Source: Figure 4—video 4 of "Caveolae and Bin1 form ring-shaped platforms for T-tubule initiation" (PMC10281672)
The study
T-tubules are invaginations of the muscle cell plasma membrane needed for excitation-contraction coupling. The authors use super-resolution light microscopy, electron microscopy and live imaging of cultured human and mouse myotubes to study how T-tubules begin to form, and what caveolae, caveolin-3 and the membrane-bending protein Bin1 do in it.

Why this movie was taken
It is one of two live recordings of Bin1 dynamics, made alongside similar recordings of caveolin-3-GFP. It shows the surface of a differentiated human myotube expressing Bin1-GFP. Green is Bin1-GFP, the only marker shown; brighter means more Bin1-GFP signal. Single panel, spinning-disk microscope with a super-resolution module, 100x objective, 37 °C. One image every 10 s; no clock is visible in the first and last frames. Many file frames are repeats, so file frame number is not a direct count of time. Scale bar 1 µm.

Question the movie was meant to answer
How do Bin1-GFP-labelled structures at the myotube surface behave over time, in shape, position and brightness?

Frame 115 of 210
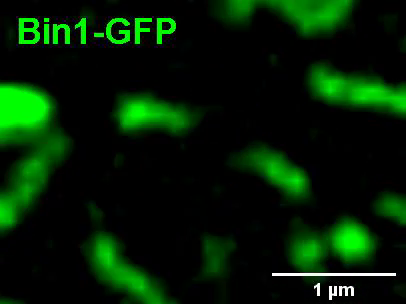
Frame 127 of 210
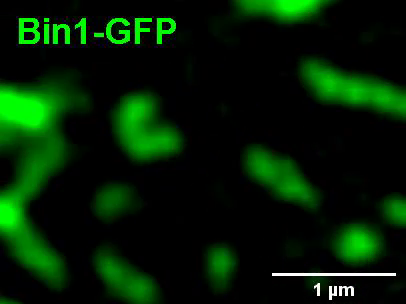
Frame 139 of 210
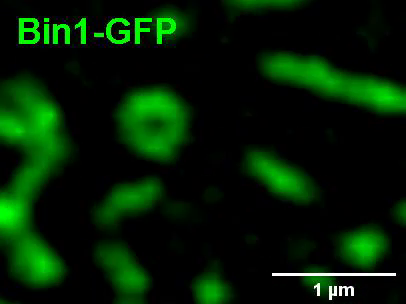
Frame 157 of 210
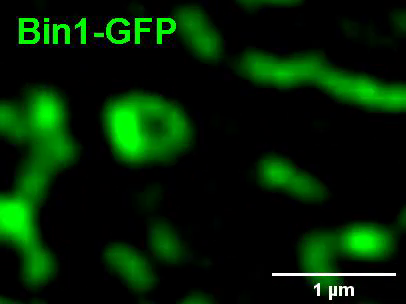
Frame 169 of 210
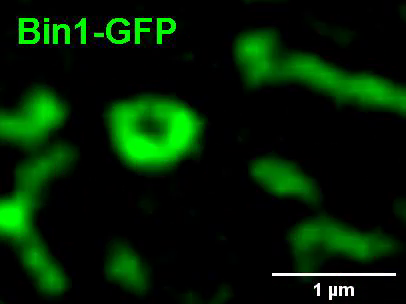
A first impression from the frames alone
The ring could be a tubule that winds onto itself and then unwinds as the outgoing tubule. Seen: a rod curls and closes, a doubled-looking bright sector lengthens around the rim until it is even, and the ring's signal at least doubles. A tubule of similar thickness then leaves while the ring loses about half its signal, and for a time ring plus tubule is nearly constant. Inference: this is what a second turn would give if the growing end passed over the first turn and later left the ring. A ring about 0.7 µm across with a rim about 0.2-0.3 µm thick has a midline of very roughly 1.3-1.6 µm, comparable to the roughly 1.1 µm tubule. Against it, the tubule leaves only slightly off the ring's middle rather than clearly along a tangent, the ring also loses its open centre, and local recruitment followed by budding predicts much of the same. The background treats tubes only as invaginations, so coiling would be a different geometry.

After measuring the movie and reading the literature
Some muscle membrane rings form from curling rods
In two of two Bin1 rings whose formation could be followed, a short rod on the muscle cell curled into a ring that was about twice as bright in one stretch, as if the tube overlapped itself, but unwinding into the outgoing tubule was not shown.

First, what failed. Two strands were never resolved, and no membrane dye or z-series exists for this event, so self-overlap and unwinding remain inferences. The tubule leaves the ring nearly radially, carries more signal per length than a single turn, and the bright stretch moves at both ends. These results count against simple unwinding of a second turn.

What is seen is still striking. A short Bin1-GFP rod on a human myotube bends into a C and closes. A bright stretch then appears near the last gap and lengthens round the rim from about 80 to 200 degrees until the rim is even. It is about twice the dim rim, which stays nearly flat for some 50 s. With a similar measure, another Bin1 ring stayed at 1.24-1.59 in 12 of 12 images, although it later rose beside merging structures. The ring's signal more than doubles. A tubule then emerges, and over 183-201 the ring's loss (498k) nearly equals the tubule's gain (511k), with clipped pixels making this approximate. Neighbours do not follow the ring.

In the other Bin1 movie a bent rod also curls and closes, with a 2-3 times brighter stretch where its ends meet, and a tail later leaves in line with that rim. So curling with a bright closure occurs in 2 of 2 Bin1 rings followed through closure; the travelling stretch occurs in 1 of 3 Bin1 rings measured. In one of two caveolin-3 movies a ring opens into a rod and recloses with nearly constant signal, and a second object probably does the same. The other starts with formed rings and shows a spot then a tubule.

The rival is the paper's model: Bin1 and caveolae gather on one side of a ring, which then buds. It explains the radial exit and the rising total; it does not by itself explain a C that closes or a bright stretch that travels while the rest stays flat. A hairpin drawn from a flattening ring would explain the bright tubule. Rings also form with the weakly tubulating Bin1 isoform, so curling need not apply to all rings.

The paper prints the hook-to-ring frames but describes a platform. Zebrafish work mentions looping connecting tubules. I found no report of rings made by self-overlap. I give overlap about 55 percent and true unwinding about 15. Tomography of rings caught with one bright stretch would decide.

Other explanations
1) Polarised recruitment, then budding (the paper's model; about 30%). For: bright Cav3 spots precede tubules; radial exit; ring loss equals tubule gain if coat flows into a bud; total Bin1 rises. In video 3 a fixed bright side followed by a tail also fits it. Against: here the bright stretch travels and the bud comes only after the rim is even; dim rim nearly flat.
2) A second rod docks on the ring and circulates (about 10%). For: both sector ends move; crowded field. Against: no incoming rod seen; the stretch starts near the last gap.
3) Hairpin: the ring flattens and a doubled loop is drawn out (about 20% for the emission step, compatible with curling). For: tubule 1.4-1.7x the one-turn signal per length, centre closes, two lobes at 195; a Cav3 ring flattens into a slit. Against: two strands not resolved.
4) Clipping, focus, tilt or repeats (about 5%). Repeats removed, neighbours do not follow the ring; single plane, so tilt of the rim is not excluded.

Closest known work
PMC10281672 (source, opened) is nearest: same event and printed hook-to-ring frames; differs in reading a ring platform that buds a tubule, without curling, end overlap, ring reopening or signal transfer. What is left as new is that reading plus the measurements. PMC7381618 (zebrafish T-tubules, passages opened): connecting tubules 'frequently looped' to the sarcolemma; no ring from a curling Bin1 rod in the passages read. PMC10281668 (Insight, passages opened): repeats the platform reading. PMC4614383, PMC7949082, PMC9181712: search openings only; Bin1 assembly on tubes and dynamin 2 interplay, nothing on tubules curling. Eight searches of titles and abstracts found no report of Bin1 or Cav3 rings made by self-overlap; full texts and movies elsewhere were not searched.

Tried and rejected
Literal unwinding of one strand: exit direction and signal per length are against it. Fixed-start second turn: trailing edge moves. Global gain, focus and repeats: tested with neighbours and frame differences. Control ring in video 3: flat at 1.24-1.59 for 12 images, later up to 2.25 near merging structures, so a ratio near 2 alone is not proof of overlap. Angular fit on the Cav3 video 2 ring drifted off the ring and is discarded. Skeleton lengths inside small rings are unreliable, so turns were not counted from ring-to-rod length. The circle fit is poor once the centre closes (183-195).

